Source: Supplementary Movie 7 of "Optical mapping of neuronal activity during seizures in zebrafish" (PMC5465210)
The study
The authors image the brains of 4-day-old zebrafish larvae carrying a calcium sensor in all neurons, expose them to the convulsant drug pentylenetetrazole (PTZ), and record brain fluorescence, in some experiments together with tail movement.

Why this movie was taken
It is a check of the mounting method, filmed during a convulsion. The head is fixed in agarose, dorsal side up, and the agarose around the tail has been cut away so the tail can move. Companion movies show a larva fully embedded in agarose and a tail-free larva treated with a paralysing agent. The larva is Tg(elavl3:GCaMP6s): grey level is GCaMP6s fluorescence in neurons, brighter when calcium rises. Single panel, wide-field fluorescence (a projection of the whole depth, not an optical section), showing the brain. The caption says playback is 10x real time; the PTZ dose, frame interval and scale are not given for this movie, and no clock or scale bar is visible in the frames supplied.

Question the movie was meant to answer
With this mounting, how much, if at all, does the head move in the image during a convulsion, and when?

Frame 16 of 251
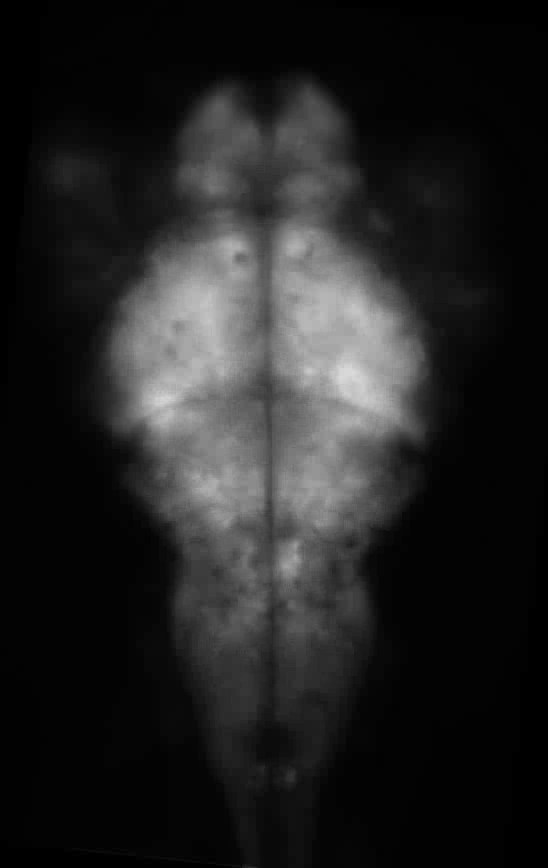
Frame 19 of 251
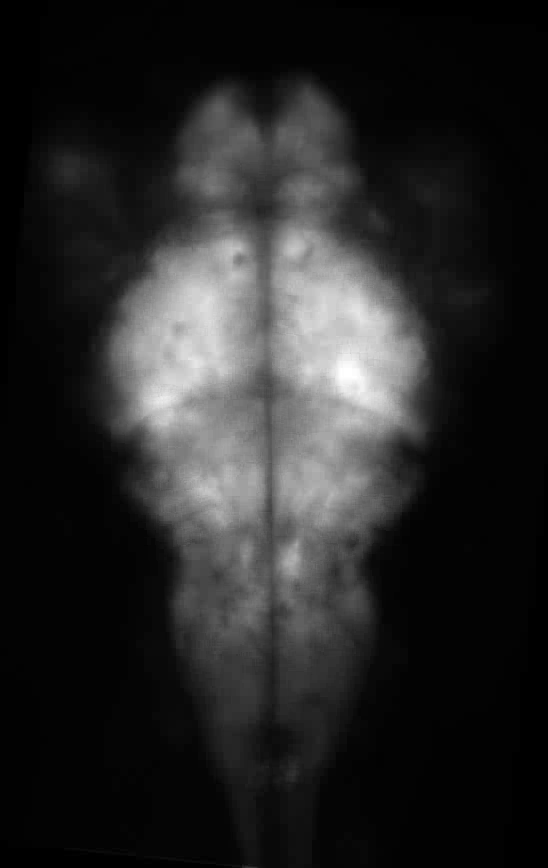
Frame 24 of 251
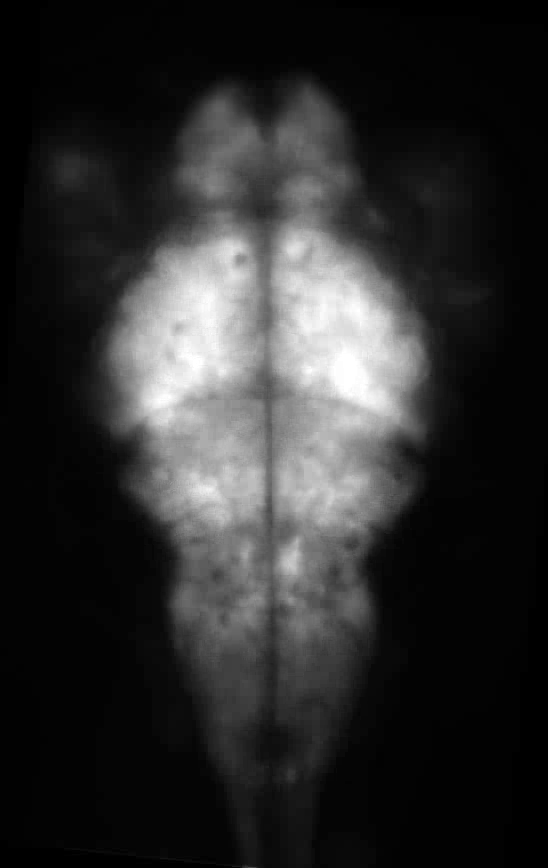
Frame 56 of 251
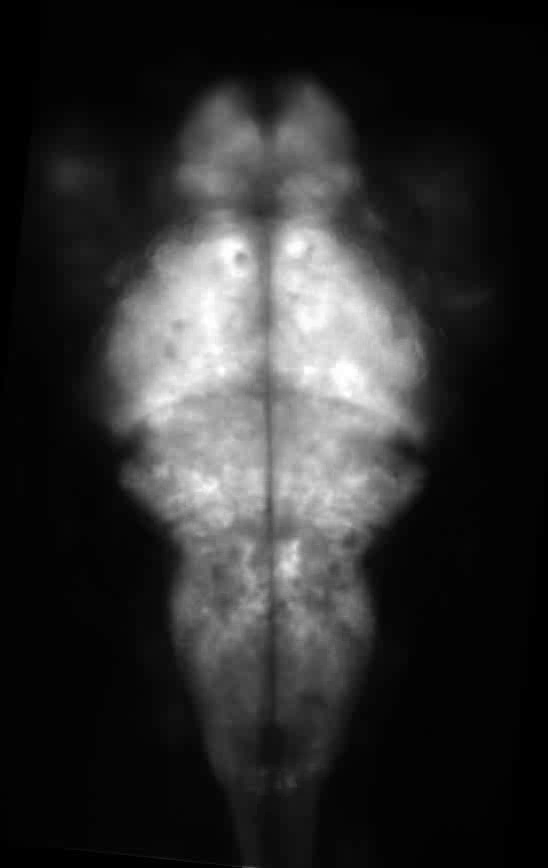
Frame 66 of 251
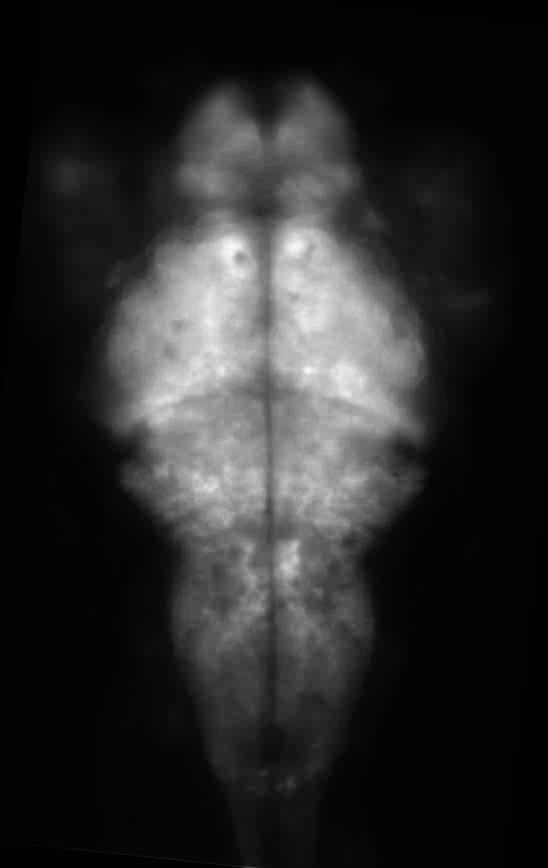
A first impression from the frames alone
Jerks appear to space out toward the end of the discharge, like clonic slowing. Measured in the earlier notes: steps fall near frames 30, 33, 36, 41, 46-48 and 54, so intervals go from about 3 to about 5, then 6-8 frames, and then movement stops. The second discharge has a twitch at frame 139, steps at 142-144 and one at 158, again with a longer last gap. Established knowledge: bursts become less frequent before many seizures end. Inference: the motor jerks may report such slowing, which the slow calcium sensor smooths over. Few events and coarse sampling make this tentative.

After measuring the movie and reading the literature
Slowing of seizure jerks is not shown
Small head jerks in a convulsing fish larva do get further apart before one seizure ends if they are counted in one particular way, but other counts and the next seizure do not agree, so the film does not show that the jerks slow down.

During a convulsion the head of this larva, fixed in agarose with its tail free, still moves a little. The first reader saw jerks near frames 30, 33, 36, 41, 46-48 and 54 and read the growing gaps as clonic slowing.

What speaks for that reading comes first. If neighbouring steps are merged, the caudal hindbrain cluster gives almost that list, with intervals 3, 3.5, 4.5, 6 and 7 frames, in 4 of 4 settings at 1-1.5 pixels (p 0.02 or less). My test of the tail in movie 4 is also weak: it missed artificial slowing of 1.5- and 2-fold (0 of 6) and found only 3-fold (3 of 3). So mild slowing is not excluded.

The jerks themselves are real. Steps of 1.6-5.8 pixels stand far above a quiet-frame limit of 0.12. A curarised larva, one animal, shows 0 of 129 steps above 0.3 pixel, so muscle very likely drives them. Refresh frames of the compression blur timing at 37, 49, 145, 157 and 169.

The slowing is not established. The same caudal rule in the second discharge gives no lengthening in 0 of 4 settings at p<0.05, and there the sign of the trend flips with the merging gap (9 of 9 rising, then 2 of 8). The supposed last jerk at 158 is followed by steps to 170. Over all merged lists, 4 of 17 and 1 of 17 reach p<0.05 in the two discharges; these lists are not independent. The steps also alternate in sign: the tissue slides caudally and returns. Counted as pulses, peaks fall at 31, 39 and 47 with a release at 53-54, nearly even, though lower prominence adds a peak at 43.

In movie 4, tail swings stay at 8-11 per 2 seconds until about 25 seconds, then drop to 4 and none; the last two intervals are long. Averaging that tail to about 5.5 Hz leaves slow deflections over several samples. The paper's brain recordings used 200 ms exposures. If this movie did too, which is untested, its steps are probably shifts in mean posture rather than single beats.

Figures 3, 4 and S5 of the paper do not resolve or analyse intervals within a burst. Slowing before termination is well described elsewhere (PMC9377802).

The claim covers one fish and two discharges. Faster tail video or an electrode across many seizures would decide it.

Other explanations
(a) Genuine clonic slowing: about 0.17. For: merged caudal series in discharge 1; some discharge 2 lists; last two tail intervals in movie 4 are 0.60 and 0.36 s after mostly 0.12-0.3; known in other seizures. Against: discharge 2 under the same rule; pulse spacing 8, 8, about 7; tail swings 8-11 per 2 s until about 25 s, then 4, then 0. (b) Near-regular rhythm of about 8 frames: about 0.1. Three peaks in one discharge, not in the second, not robust to prominence. (c) Compression creates the jerks: about 0.05. Against: steps at 33, 46, 48, 54 are off refresh frames; same 12-frame refresh in movie 8 gives none above 0.3 px. It can still shift times at 37, 49, 157, 169. (d) Changing calcium pattern mimics motion: about 0.03. Against: reversal within 1-3 frames; none under curare.

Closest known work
Nearest: PMC9377802 (opened, passages): states that jerking in the clonic phase slows before ceasing; fits exponential lengthening of inter-burst intervals in a model, whole guinea-pig brain and a patient. Same: the phenomenon proposed. Differs: bursts resolved, not zebrafish. PMC7089769 (opened, passages): slowing before termination in model and patient microelectrode data. PMC12141442 (opened, passages): 160 fps larval zebrafish seizure behaviour; no interval-to-end analysis in passages seen. PMC6424556 (opened, passages): paralysed larvae, no motor jerks. Left as new: nothing established; slowing in larval zebrafish jerks would only be a new case of a known kind.

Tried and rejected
Weighted centroid of the caudal cluster: confounded by brightness and compression blocks. Fixed-template tracking far from its template: correlation falls to 0.6-0.9; consecutive-frame registration used for steps. My earlier statement that no threshold gives a trend in discharge 1 holds only for unmerged lists and is withdrawn as a general claim. Movie 4 as a strong refutation: withdrawn, low power. Movie 4 degraded to about 5.5 Hz gave no spurious slowing (rho -0.28 to 0.10), so slow sampling alone is not shown to make the pattern. Frame-difference bouts in movie 4: contaminated by periodic refreshes.

